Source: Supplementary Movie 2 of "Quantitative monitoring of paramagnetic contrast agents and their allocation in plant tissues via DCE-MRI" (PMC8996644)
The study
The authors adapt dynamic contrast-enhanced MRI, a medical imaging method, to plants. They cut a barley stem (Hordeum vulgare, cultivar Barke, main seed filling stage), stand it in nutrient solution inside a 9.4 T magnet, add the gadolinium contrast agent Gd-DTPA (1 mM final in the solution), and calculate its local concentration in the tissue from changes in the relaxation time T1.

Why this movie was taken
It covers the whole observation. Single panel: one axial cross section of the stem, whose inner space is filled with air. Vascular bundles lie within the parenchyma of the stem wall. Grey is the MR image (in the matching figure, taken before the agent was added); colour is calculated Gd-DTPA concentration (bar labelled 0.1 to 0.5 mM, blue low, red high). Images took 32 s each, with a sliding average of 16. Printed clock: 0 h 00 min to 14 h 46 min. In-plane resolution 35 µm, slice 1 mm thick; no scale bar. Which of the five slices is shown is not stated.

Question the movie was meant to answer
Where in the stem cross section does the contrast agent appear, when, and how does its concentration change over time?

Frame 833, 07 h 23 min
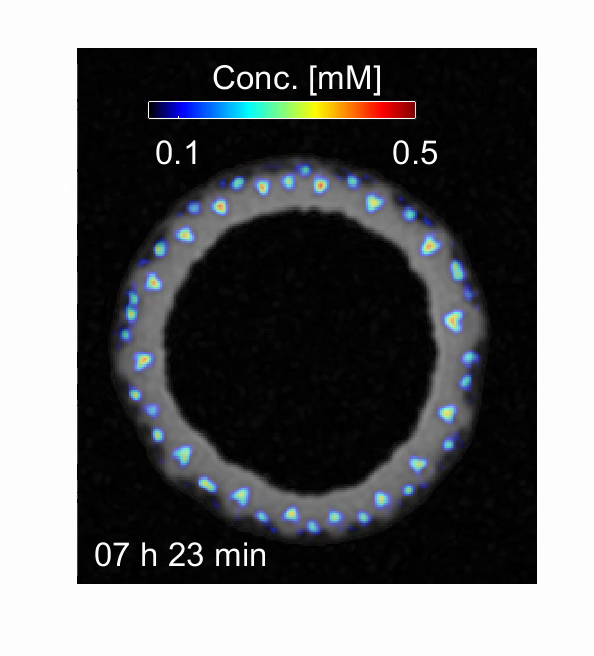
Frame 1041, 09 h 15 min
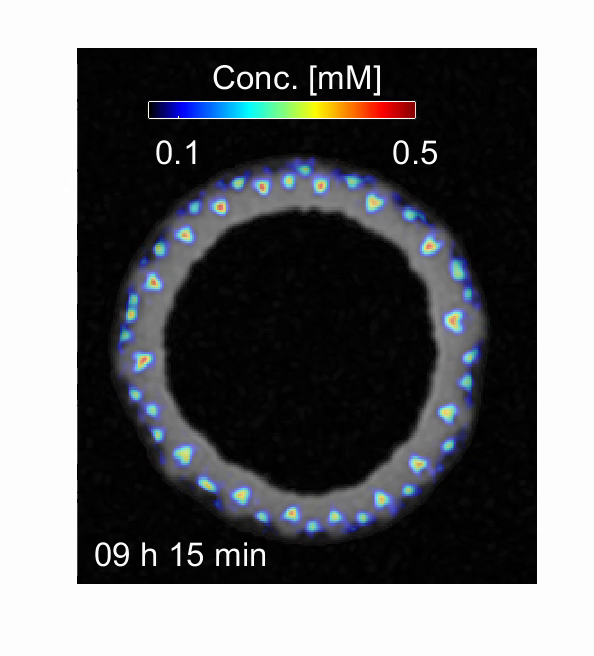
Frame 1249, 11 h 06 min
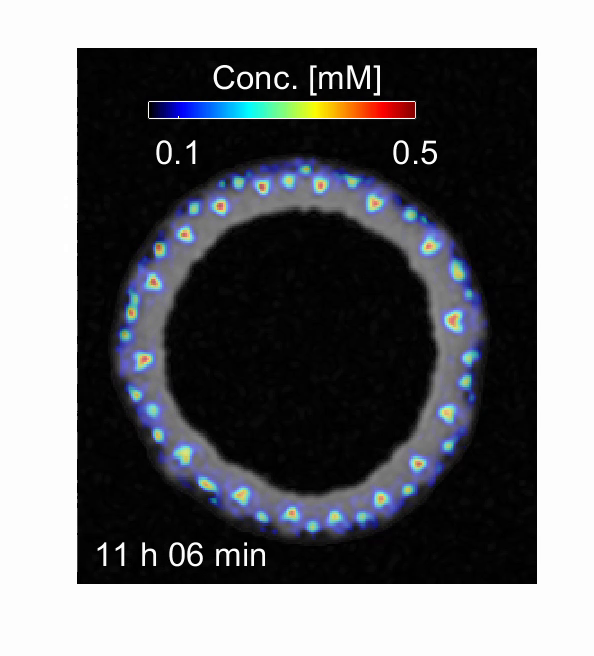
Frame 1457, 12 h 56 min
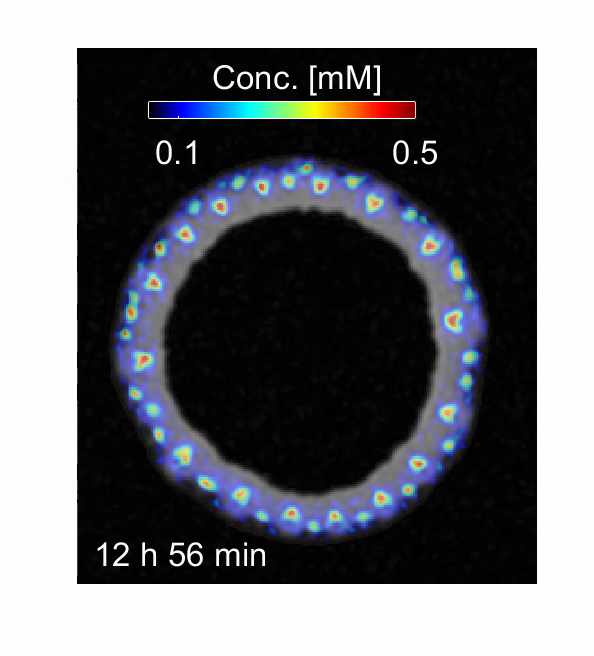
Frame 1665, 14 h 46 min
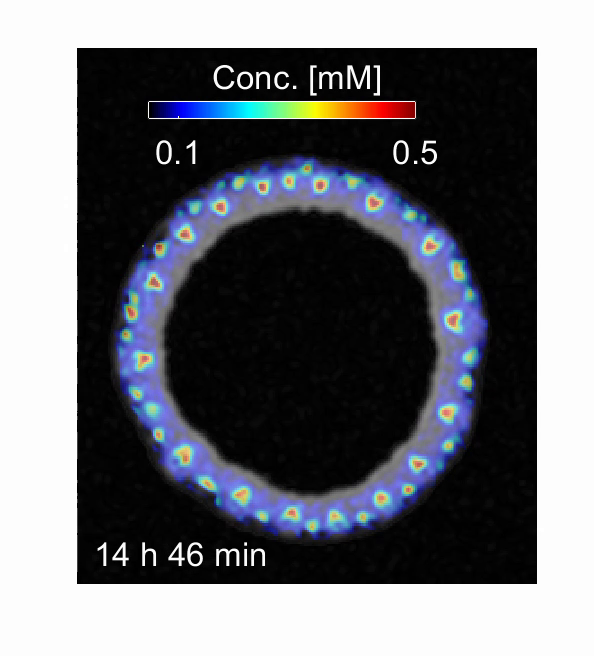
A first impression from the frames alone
Parenchyma becomes detectable only after a delay of many hours, then over wide areas. Seen: the tissue between bundles is almost free of signal for about 7 h, is patchy at about 9 h, then joins into a nearly continuous weak field between about 9.5 and 13 h, at about 0.06-0.1 mM. Established knowledge: free diffusion of a small chelate could cross such distances in a few hours. Inference: the delay could be slow wall diffusion, a partly sealed bundle sheath, a gradual fall of cell barriers in excised tissue, or simply a smooth rise crossing a detection threshold in many voxels together. The level is high for wall space alone, so membrane leakage or flooded air spaces deserve a test.

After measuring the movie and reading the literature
Late stem-wall signal is largely a display effect
In one cut barley stem, contrast agent seems to appear between the veins only after about 8 to 13 hours, but the movie hides everything below 0.05 mM, and extrapolating the visible curves puts the start at about 3 to 5 hours in tissue 40 to 80 micrometres from a vein, for a reason the movie cannot settle.

No agent-free or second stem exists, and values under 0.05 mM are not displayed, so neither the identity of the signal nor its true start can be tested in the movie.

The observation itself holds in this one stem. Parenchyma more than 40 um from any bundle was above the floor in 2% of pixels at 7 h, 13% at 9 h, 40% at 11 h and 74% at 14.6 h. The outer half led in 3 of 3 matched distance bins, and most medians ended near 0.06-0.10 mM.

Much of the visible delay is a display effect. The colour bar begins at 0.05 mM over a fixed grey image. In 4 of 4 bins at 40-80 um, extrapolating the visible curve gives an onset of 3.0-4.8 h, while the floor is crossed at about 10-13 h. The paper's Fig. 5F, drawn without the floor along one line, leaves zero at about 4 h by eye. The reader's refuting case, a straight rise from the first hour, fits 3.8-4.0 times worse than a delayed line at 40-80 um outer, but only 1.5-2.5 times worse on the inner side and no worse at 80-110 um inner.

Does the remaining curvature demand a change in the tissue? Not at 40-80 um. Bundle concentration rises from 0.15 to over 0.4 mM, and a constant leak driven by it fits those 4 bins nearly as well as a delayed line. It fails elsewhere: over all distances it beats a straight line in only 5 of 10 median bins, losing in all 4 within 40 um. Fig. 5F by eye is also lower at 5 h than it predicts. Passive diffusion fits only roughly and leaves outer tissue too low. I therefore give the constant leak about even odds. If the signal is gadolinium, movement is far slower than free diffusion (inference), so some hindrance exists; whether wall, sheath or membrane is untested. A failing barrier is neither required nor excluded. Ageing tissue with falling T1 also remains open, although an independent end-point T1 map argues against scanner drift. The level does not demand leakage into cells: with a 1 mM bath, a tenth of the volume would suffice (inference).

The source paper already reports and plots the late spread and leaves its route open. In sorghum stem, a tracer also passed the mestome sheath to parenchyma walls. What remains new is small: a caution about the floor, and that the 'traces' cover about three quarters of the parenchyma in this slice.

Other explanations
A. Pure threshold on a linear rise from time zero: disfavoured, not in every bin. Straight-line residuals are 3.8-4.0 times those of a delayed line at 40-80 um outer (2 of 2), only 1.5-2.5 times at 40-80 um inner, and about equal at 80-110 um inner (0.82e-3 against 0.78e-3 mM). Fig. 5F is concave up by eye. About 10% as the whole account.
B. Barrier loosening or membrane leakage in the ageing cut stem: about 15%. For: onset differs little with distance at 40-110 um outer (4.4, 4.8, 4.2 h) and Fig. 5F is lower at 5 h than a constant leak predicts. Against: a constant permeability suffices at 40-80 um. No viability data.
C. Level too high for wall space: not needed. With a 1 mM bath, 0.06-0.1 mM equals 6-10% accessible volume at bath strength (inference); evaporation could concentrate it. Flooded air spaces untested.
D. Non-Gd T1 change or gain drift: about 15%. For: no control stem; a uniform fractional signal rise would look larger where T1 is short, that is outside first (hand calculation from equation 5: 0.05 mM needs about +14% signal at T1 1 s, about +40% at 2.5 s). Against: the separate end-point T1 map looks like the dynamic one (Fig. S1), which argues against gain drift but not against tissue ageing.
E. Plain hindered diffusion with rising sources: overlaps with the favoured account; its own onset against distance was not computed.
F. More small bundles outside explain outer-first: contributes; at matched distance a modest difference remains (k 0.024 against 0.020 at 40-60 um).

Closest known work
Nearest: PMC8996644 (source, opened): same stem, late spread reported and plotted. Left as new: only the decoded parenchyma curves by distance and the display-floor caution.
PMC4518677 (opened at passages): in sorghum stem, tracer (safranin) diffused from veins to parenchyma walls, so the lignified mestome sheath is not an absolute barrier; it cites lanthanum and iron crossing maize bundle-sheath walls. Same: apoplastic exit in a grass stem. Differs: a dye, starting from phloem, no hours-long quantitative curve in the passages read.
PMC4063760 (opened at passages): 5 mM Gd-DTPA did not raise electrolyte leakage of rice roots over 3-12 h; speaks weakly against agent-caused membrane damage, in a different organ and species.
PMC9228485 (opened at passages): Gd chelate in maize stem bundles per its abstract; no lateral time course in the passages read.
Searches gave no closer Gd time course in a stem wall; this collection is incomplete.

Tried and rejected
Sub-threshold signal from the grey underlay: impossible, it is static (that first tissue mask also included white page margin and was dropped). First decoding lost red core pixels and clipped the ring top; redone in a check, but the diffusion run and fits use the corrected version. Figure files were not in the sandbox, so Figs 2C and 5F were read by eye. Decoded values jump near 0.10-0.12 mM because blue saturates, so fits used 0.055-0.098 mM. Diffusion at D 0.01-0.1 um2/s was too slow for distant tissue; D 3 fitted worse (rms 0.0097). At 110-160 um inner too few pixels crossed the floor to fit the median; its 75th percentile favours the straight line over the leak (0.9e-3 against 1.24e-3 mM). The reader's 'free diffusion takes a few hours' is too slow: at about 400 um2/s (established order of magnitude, not fetched) 100 um takes tens of seconds.
Not run: agent-free stem, second stem, viability, elemental map, voxel-blur test of the leak model.

